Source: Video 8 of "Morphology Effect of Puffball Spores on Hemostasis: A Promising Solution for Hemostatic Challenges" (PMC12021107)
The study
Puffball spores are a traditional powder for stopping bleeding. The authors test the spores, and a dressing made with them, in blood assays and animal wound models, and examine the spores' shape, surface, composition and behaviour with water and blood.

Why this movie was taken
It belongs to a set of videos (7 to 10) on how the spores interact with water or blood. After a title card, it shows one view through a light microscope ("biomicroscope"). The printed labels say the blood is sheep whole blood treated with sodium citrate (an anticoagulant) and that playback is at 1x speed in the first usable frame; whether the speed changes later is not known. The paper describes the spores as ball-and-rod shaped, the ball about 4 µm across. No fluorescent marker is mentioned; the large orange area is presumably the blood, though no label points to it. No scale bar or clock is visible in the frames seen, and total real duration is not stated.

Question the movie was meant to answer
When spores meet whole blood, do the blood, its edge and the spores change over time, and if so how and where?

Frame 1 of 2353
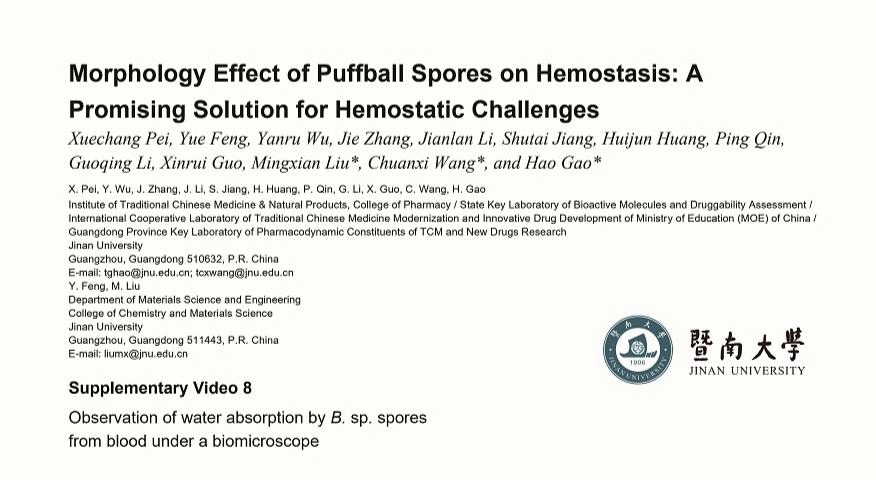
The system pairs dry puffball spores with citrated sheep whole blood, and it is not on view yet: this frame is a title card announcing "water absorption by *B.* sp. spores from blood", so the state of the cells cannot be read.

Each spore is a walled, dormant fungal cell, a ball about 4 µm across with a rod attached, probably the stalk on which it formed. Sheep red cells are known to be similarly small, about 4 to 5 µm, and they float in plasma with platelets and clotting proteins. At a wound, platelets plug the gap and thrombin, whose production needs calcium, turns fibrinogen into a fibrin mesh. Citrate binds that calcium, so ordinary fibrin clotting should be largely held back here. Early changes would therefore more likely reflect physical contact: plasma wetting the spores, capillary flow through gaps between them, or red cells packing as fluid leaves.

The card's "absorption" is the authors' interpretation. Plasma could enter the spore walls or merely fill spaces between spores, while drying or simple spreading could also move the blood's edge. Puffball spores are often water-repellent, so wetting may not be immediate. The coming frames must show whether the edge moves, and whether spores swell, gather or stay put.

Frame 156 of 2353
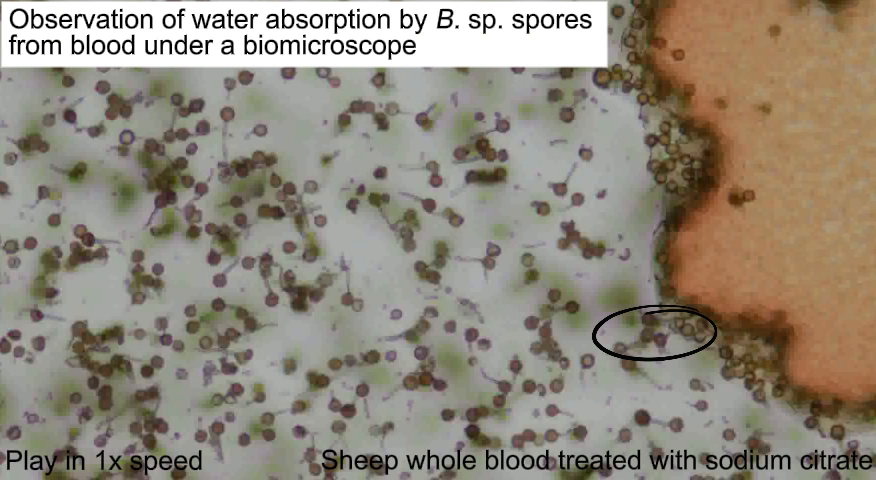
The blood and spores are already in contact at this first view, so the starting moment is missed and no movement can be read yet. Away from the blood, the spores lie singly or in small clumps, dark, with many rods visible, and are probably still dry in air. Where they meet the blood they crowd into pockets along its scalloped margin, and a few lie within the blood itself.

In these pockets many spores look like pale-centred rings, and a thin outer line runs beyond the coloured blood. Together these suggest a film of plasma has wetted the nearest spores while most red cells stay behind; liquid around a spore would scatter less light than air and make it look paler. Capillary pull into the gaps would do this without the spore walls absorbing water, and some rings could be red cells, which are similar in size. The authors' circle marks spores spanning this margin, where wetting might spread next.

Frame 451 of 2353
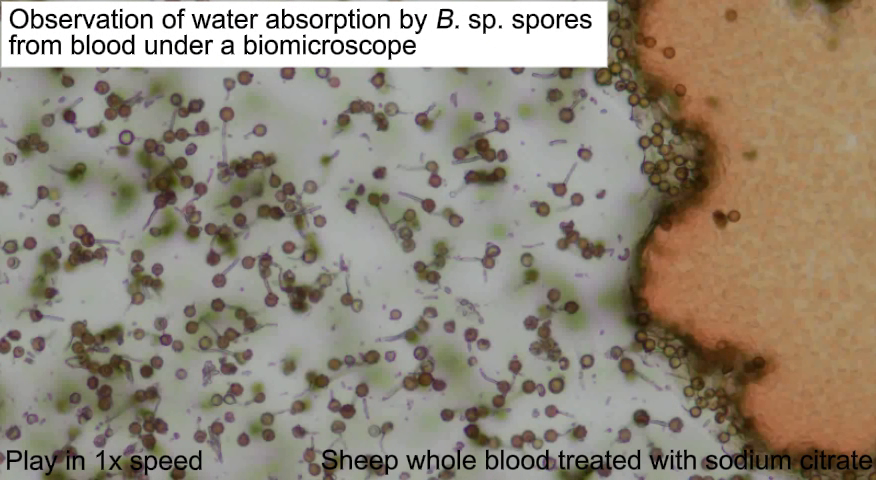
The blood is surging into the spore field and then nearly stalling, and its lowest lobe goes farthest. That lobe gains five to six spore diameters (over 20 µm), mostly in the first third of the interval, while the middle lobe gains about two (roughly 9 µm) and the spore pocket between upper and middle lobes barely moves. Spores farther out hold their positions, so this is real flow. A spore pair inside the blood drifts the same way, showing that the fluid behind the margin moves too.

Spores at the front are gathered up rather than left behind: those in the first circle join the pale-centred ones, and the pocket between the middle and lower lobes travels with the blood. Surface tension probably drags spores along while plasma wets the gaps and pulls blood after it. The thin rim ahead of the middle lobe has largely merged into a dark border, fitting red cells catching up with a plasma film. Spores caught there may pin the margin and slow it.

No spore clearly swells, so wetting and capillary spreading explain this without uptake into spore walls; simple drop spreading could also contribute.

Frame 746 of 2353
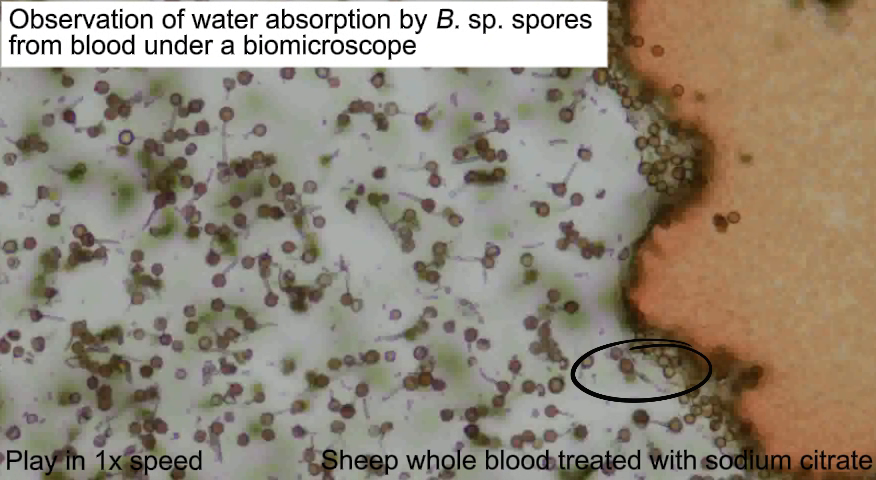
The blood's edge is now creeping far more slowly and only locally, but the blood behind it has not stopped. The tip and lower flank of the middle lobe gain at most about one spore diameter (2 to 4 µm), and the upper pocket barely changes. The spore pair inside the blood no longer drifts, whereas the fine red-cell texture deeper in keeps streaming along the margin toward the lowest lobe, by as much as five spore diameters (about 20 µm). The pair is therefore probably held against the glass and is a poor gauge of the flow.

On the lower flank, pale-centred spores are nudged outward and packed closer together, while the darker, rod-bearing spore just beyond them holds its place. The gap to it therefore narrows, and the new circle spans this dry-to-wet transition. Probably the spores here pin the contact line, and plasma seeps through the gaps between them, tugging them together by surface tension before red cells follow.

A slow edge does not require clotting, which citrate should restrain, and the streaming argues against it; pinning, a weaker capillary pull or drying would each suffice. No individual spore measurably swells, so uptake into spore walls remains undemonstrated.

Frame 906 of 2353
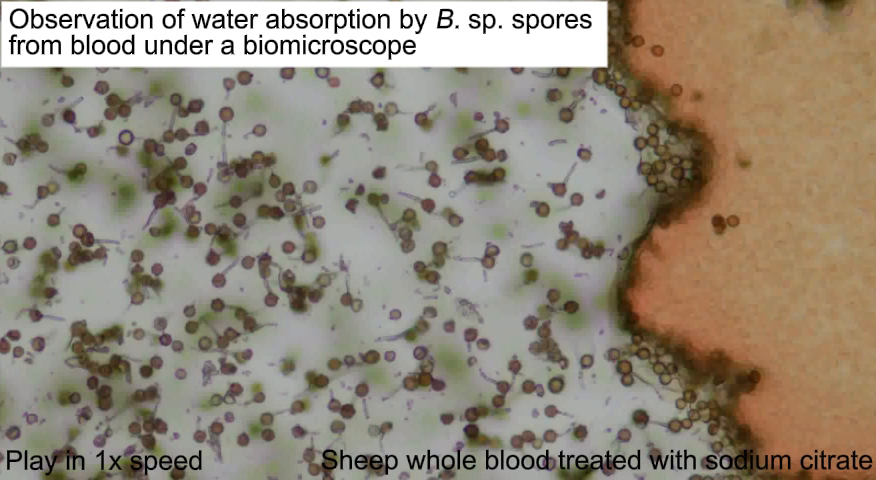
A thin plasma film is probably now advancing ahead of the blood without the red cells following. The coloured margin moves by only a small fraction of a spore diameter, yet the rod-bearing spore just off the lower flank turns from dark to pale-centred in one short step about two-fifths of the way through, and stays that way. Late in the interval a blurred spore beside it comes sharply into focus, touching it, perhaps drawn level by liquid bridging the two. A dark spore slightly farther out stays dark, so a uniform focus or brightness change is unlikely, although compression may sharpen the timing.

Plasma likely seeps through the narrow gaps between spores and along their rods, replacing air at the spore surface and cutting light scatter. Red cells, similar in size to the spores, probably cannot enter so thin a film, so the packed spores would act as a crude filter. Meanwhile red cells deeper in the blood still stream toward the lowest lobe by about two spore diameters, so the stalled margin is not set blood.

The paling spore keeps its place and does not measurably swell. Some water could be entering its wall, but surface wetting alone would explain the change.

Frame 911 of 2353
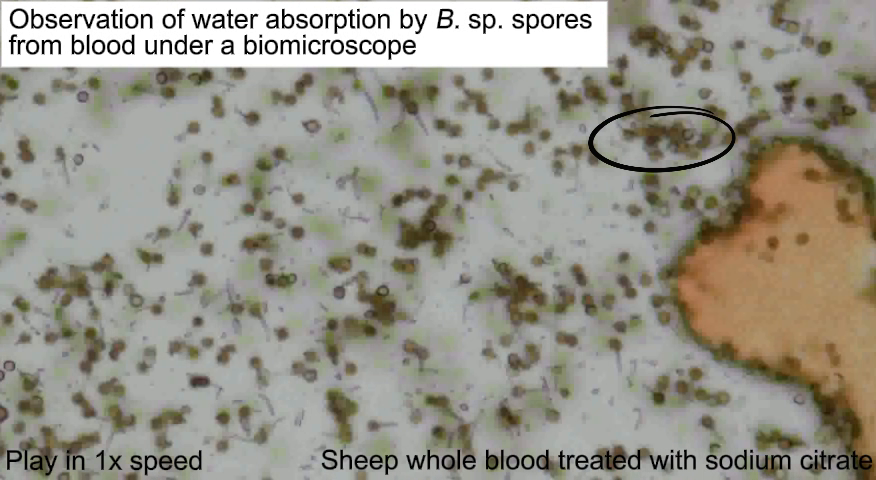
The movie cuts to a different blood-spore contact, so the sudden change is not blood retreating or spores rearranging. The margin and the spore pair hold still right up to the cut, and then the whole spore pattern is replaced at once. Whether this is another place, preparation or time is not stated, so the earlier plasma-film reading can be neither extended nor tested yet.

In this field two blood lobes push into scattered spores, with a notch between them. Spores stud the dark border and several lie inside the blood, so it has probably already engulfed some. A few spores in the notch are already pale-centred, as in the pockets of the first field, so plasma may have wetted them ahead of the red cells; the softer image hides finer detail. Blood looks deeper in colour just inside the tip, as in the first field; red cells may pack there as plasma is drawn out, but layer thickness could do the same.

The circled clump lies just outside the blood and is probably still dry, making it a fresh test of wetting.

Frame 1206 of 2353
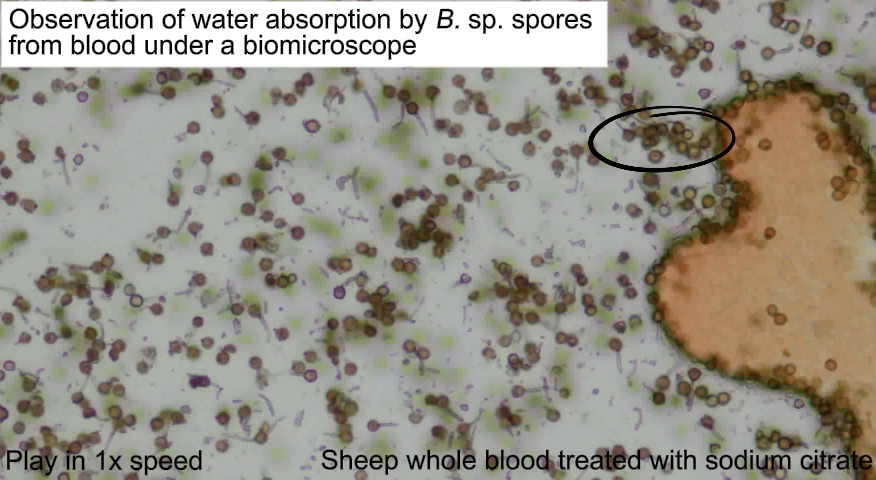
The blood is creeping into the spore field again, and unevenly: it hardly moves at first, surges, then slows almost to a stop. The upper lobe gains about four spore diameters (roughly 15 µm) and reaches the near end of the circled clump, while the lower lobe gains one to two. Spores just ahead are taken into the dark border, but the notch packed with spores between the lobes barely moves, so these spores probably pin the contact line while blood flows around them.

Inside the blood, one spore travels toward the upper lobe while its former neighbour stays put, probably stuck to the glass. The fluid is therefore flowing, not the whole view shifting. Capillary pull by wetted spores and ordinary drop spreading both fit.

Late refocusing gives even distant spores sharp rings, so paling in the circled clump cannot yet be read as wetting. No swelling is measurable.

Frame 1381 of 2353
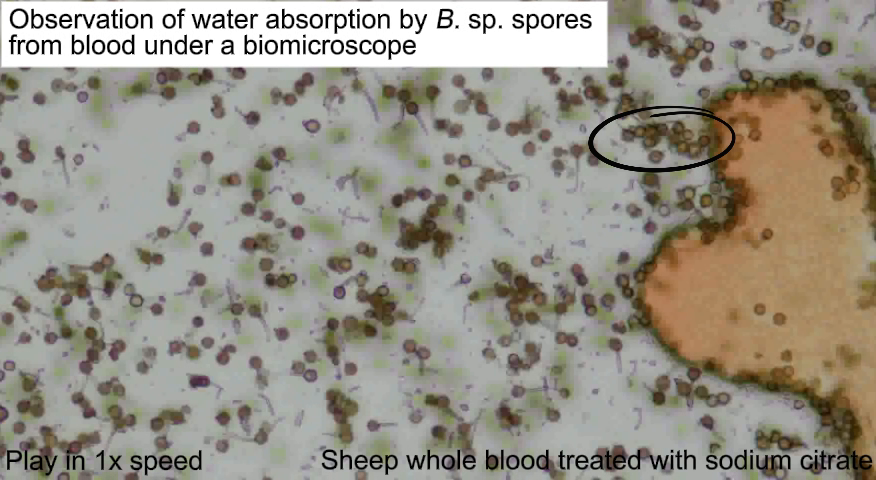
Blood keeps streaming into the lobes while their margins hold and slip at different times. For roughly the first two-thirds of the interval the lower lobe's tip is almost fixed, yet red cells along its lower side flow toward it by one to two spore diameters. Over the same time the upper lobe's outer corner, beside the circled clump, creeps nearly one diameter (about 3 µm). Then the lower tip slips outward by just over one diameter (about 5 µm), quickly at first and then more slowly, closing the gap to spores that stay in place ahead of it. The spore-packed notch remains nearly fixed.

The spore pair inside the blood starts to part before this slip and parts further during it: one drifts toward the tip while its partner stays put, probably stuck to the glass. The blood feeding the lobe has therefore not set solid. Hold-and-slip motion at the edge over continuing flow behind it fits a contact line held by spores until wetting or pressure from spreading frees it.

The circled spores keep their places, pale centres and size. Contact with the blood's border has thus produced no measurable swelling, and water entering their walls remains unproven.

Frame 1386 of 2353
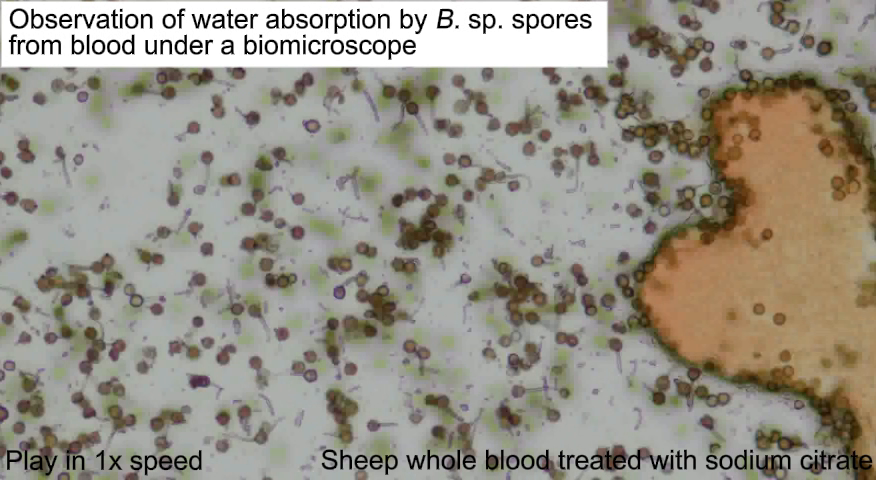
The blood and spores do not visibly change over these five frames: the margin of both lobes, the spore-packed notch and the two spores inside the blood all keep their positions, and only the authors' circle disappears. So short a span cannot tell a pinned contact line from one still creeping slowly, as the earlier advances came in bursts separated by long pauses.

With the circle gone, the formerly marked clump can be seen whole. Its nearest spores lie right at the upper lobe's dark border while the rest trail outward as a loose chain, all with the same size and pale centres as before. Such a chain could offer plasma a path of narrow gaps to follow, but no liquid is seen moving along it here, and neither wetting nor uptake into the spore walls can be judged from this moment.

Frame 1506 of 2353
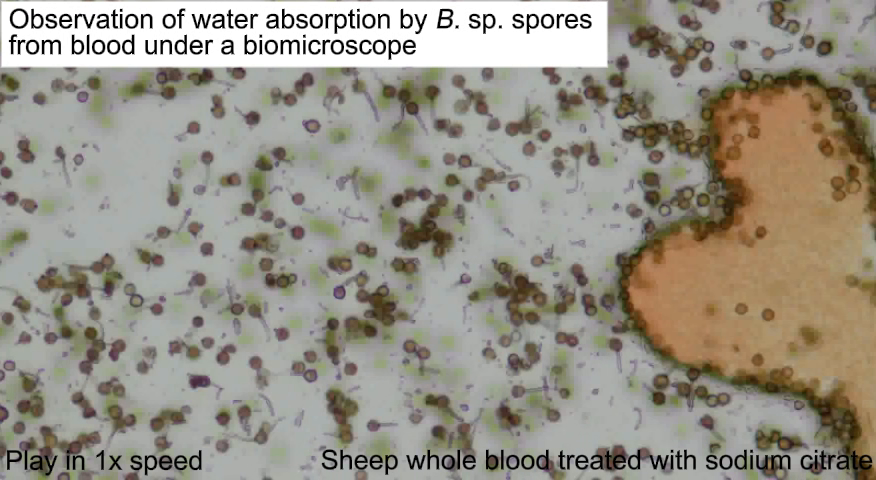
Blood is pushing into the spore field again, almost entirely through the lower lobe. Its tip gains about one spore diameter (4 to 5 µm), mostly in the first half of the interval, and then creeps more slowly without stopping. The nearest spores, previously just outside, become part of the dark border as the blood reaches them, while the upper lobe and spore-packed notch scarcely move. This again fits a contact line that slips where spores hold it least.

Behind the tip, both spores of the pair now drift toward it. The partner that had seemed stuck to the glass holds for the first part of the interval and then comes free, so any attachment was weak enough for the flow to break. An out-of-focus spore clump travels farther, about three spore diameters, probably because it rides higher in the blood, away from drag at the glass. This continuing flow argues against a solid clot here, and no spore measurably swells.

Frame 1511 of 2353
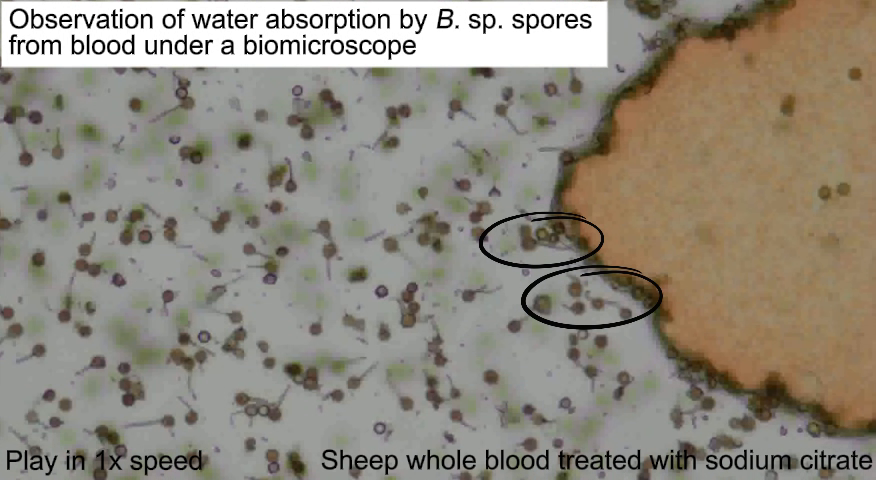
The movie cuts to another blood-spore contact, so neither the smoother, broader blood front nor the sparser spores mean the lobes have merged or spores have been lost. The previous margin and spore pair hold still before the cut, and the time and place of this new view are not stated.

Here blood meets scattered spores along one wide, finely scalloped front. Spores line its dark border and a few lie inside the blood, so it has probably already swept some up.

The two circles offer a useful comparison. In the upper one, a small clump touches the border, several spores are pale-centred, and thin lines link them to the blood; these could be rods or the edge of a plasma film. In the lower one, most spores stand apart, darker and with rods visible, so they are probably still dry. If plasma travels along touching spores, the clump should draw blood first. No movement, swelling or uptake can be judged yet.

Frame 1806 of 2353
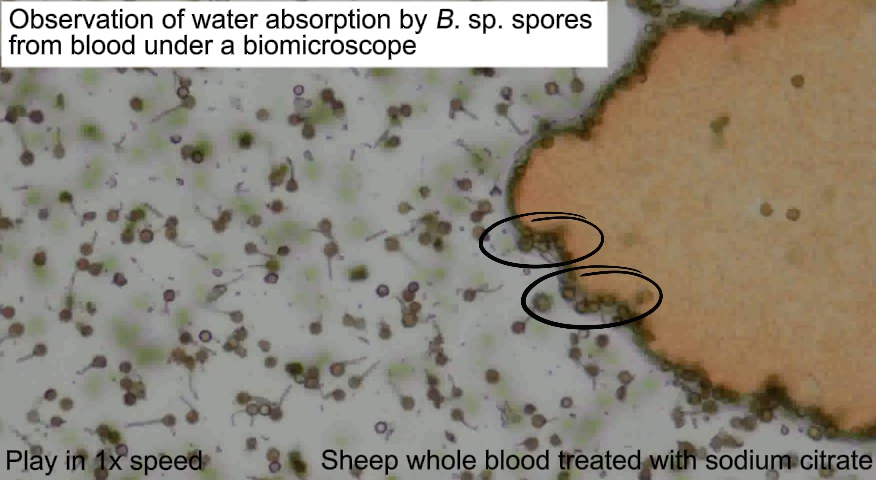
Blood surges into the spore field early, then slows smoothly to a creep, with none of the earlier stop-and-go. It goes farthest just above the upper clump, about three to four spore diameters (roughly 15 µm), forming a new lobe, while the clump's outer spores hold their places and leave a notch. My earlier idea that touching spores would draw blood first is not supported: this clump seems to pin the contact line more than it conducts blood.

The lower circle's separate spores give the clearest wetting so far. They hold still and dark until the border arrives; then two close up until they touch, and both turn lastingly pale-centred as they join the dark rim, while a dry spore just beyond them stays dark. Liquid bridging them probably pulls them together and replaces the air around them. A rod-bearing spore on the upper lobe is instead carried outward with the edge.

All the spores inside the blood drift toward the lobe and slow in step with it, so the blood behind is still fluid and feeds the advance. Capillary pull or drop spreading could drive this. No spore measurably swells, so uptake into their walls remains unproven.

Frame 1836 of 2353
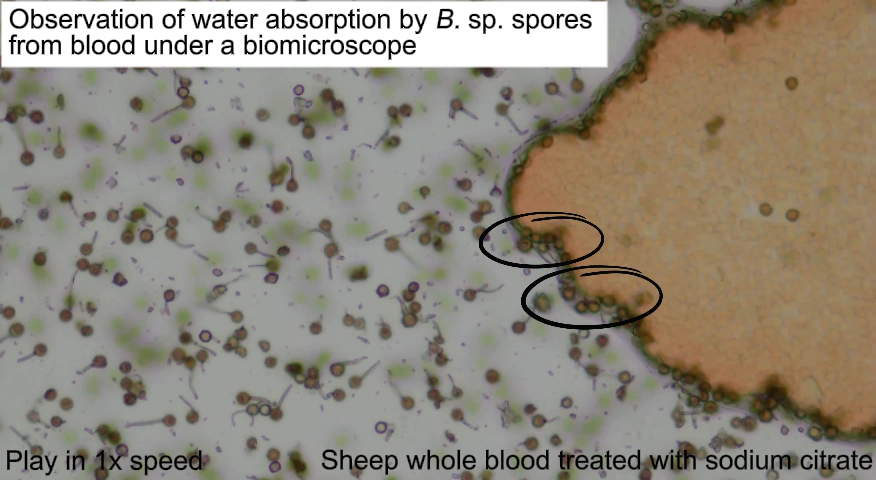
The blood has almost stopped advancing: its margin holds within a small fraction of a spore diameter, and spores in both circles keep their places. The contact line is probably pinned by the spores lining it, or the push behind it is nearly spent.

Some fluid behind the margin still creeps. The lone spore and the small clump deeper in the blood each drift toward the lobe by roughly a third to half a spore diameter (about 2 µm), while the spore pair stays put. The pair may lie nearer the glass, where drag is greater. This remaining flow argues against a solid clot there, as expected with citrate.

Circled spores at the rim gain clear, bright centres, but rods far from the blood sharpen too, so refocusing explains this better than wetting. It also brings out a fine mottling in the blood, probably its crowded red cells, with no obvious clumping around spores. No spore measurably swells.

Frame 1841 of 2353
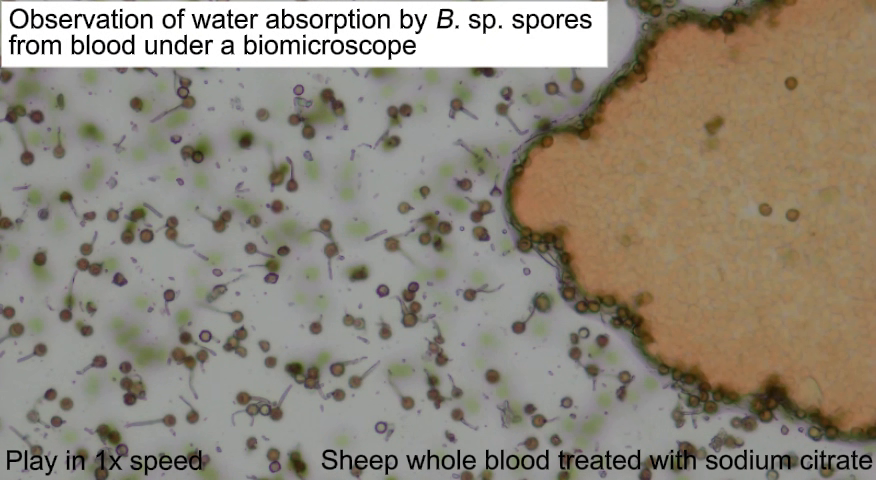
The blood and spores do not visibly change over these five frames: the margin, the spores lining it and those inside the blood all keep their places, and only the authors' circles disappear. So brief a hold fits a contact line that is pinned or nearly spent, but it is too short to show whether the slow flow behind it has stopped.

With the circles gone, the notch beside the upper clump can be read better. Several fine, curved strands run from the clump along the blood's edge to the next spores, and they look more like spore rods lying together than a single film edge. A thin, pale rim also follows the outside of the dark border, possibly plasma held among spores and rods without red cells, though an optical edge effect could look similar. Rods could help hold the contact line here, but no liquid is seen moving along them and no spore swells.

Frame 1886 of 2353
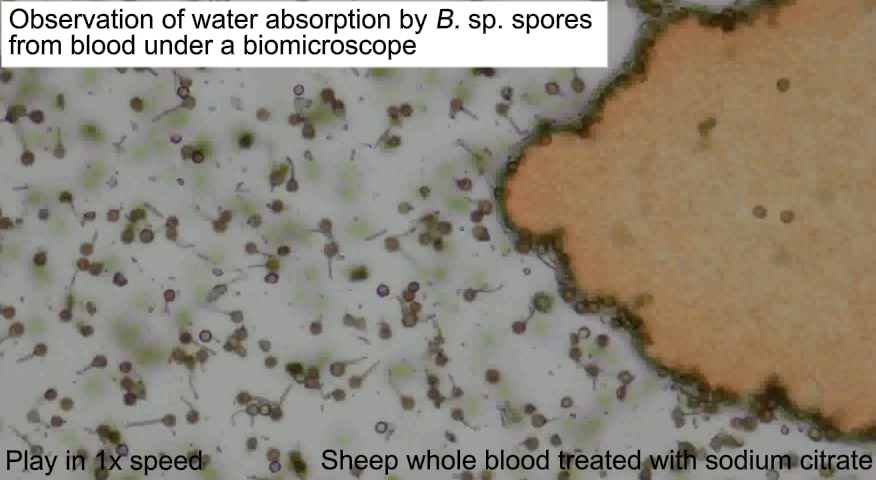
The blood creeps forward again, but only at the rounded lobe. Its tip gains about half a spore diameter (roughly 2 to 3 µm), fastest early in the interval and then more slowly. On the way it reaches a small particle, perhaps a spore fragment, which joins the rim. The spore-packed notch and the front beyond it hold, as do the dry spores outside, so the contact line is probably slipping where spores and rods hold it least.

All the spores inside the blood drift toward the lobe. The lone spore and the deeper clump move more than half a diameter, while the pair moves slightly less. The pair is therefore not fixed to the glass, only slower, and the fluid feeding the lobe has not gelled there. My suggestion that the push was nearly spent was premature.

No rim spore measurably swells, so wetting or ordinary spreading still suffices. The fading red-cell mottling is probably image softening, not lysis.

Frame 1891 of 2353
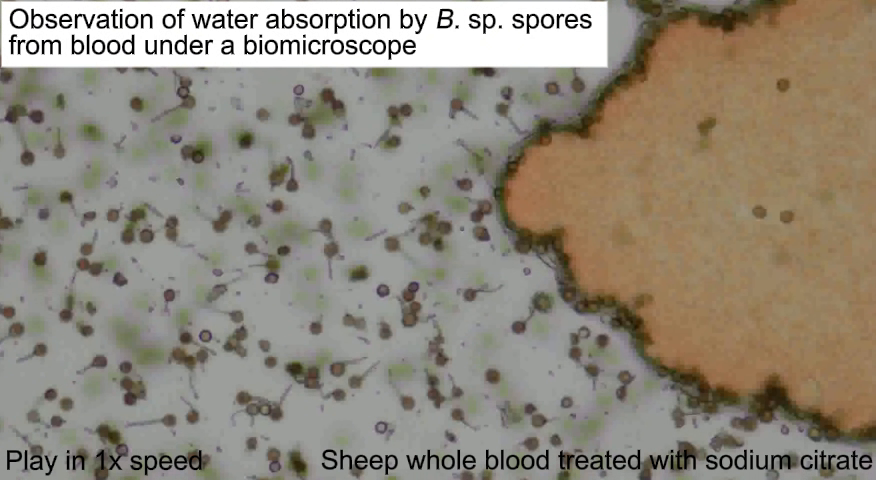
The blood and spores do not visibly change over these five frames. The rounded lobe's tip, the spore-packed notch beneath it and the spores inside the blood all hold their positions. The lobe was already slowing, so a pause this short fits either a slow creep too small to see or a contact line briefly held by rim spores and rods. It cannot show that the blood has stopped flowing or begun to gel.

The hold does leave a clear starting point for the next advance. A few spores stand just ahead of the tip, the nearest separated from the dark border by a gap of only about half a spore diameter and the others by about one. They neither move toward the blood nor change size or tone, so nothing here shows plasma reaching them ahead of the red cells, although a very thin film could go unseen. Uptake of water into the spore walls remains unproven.

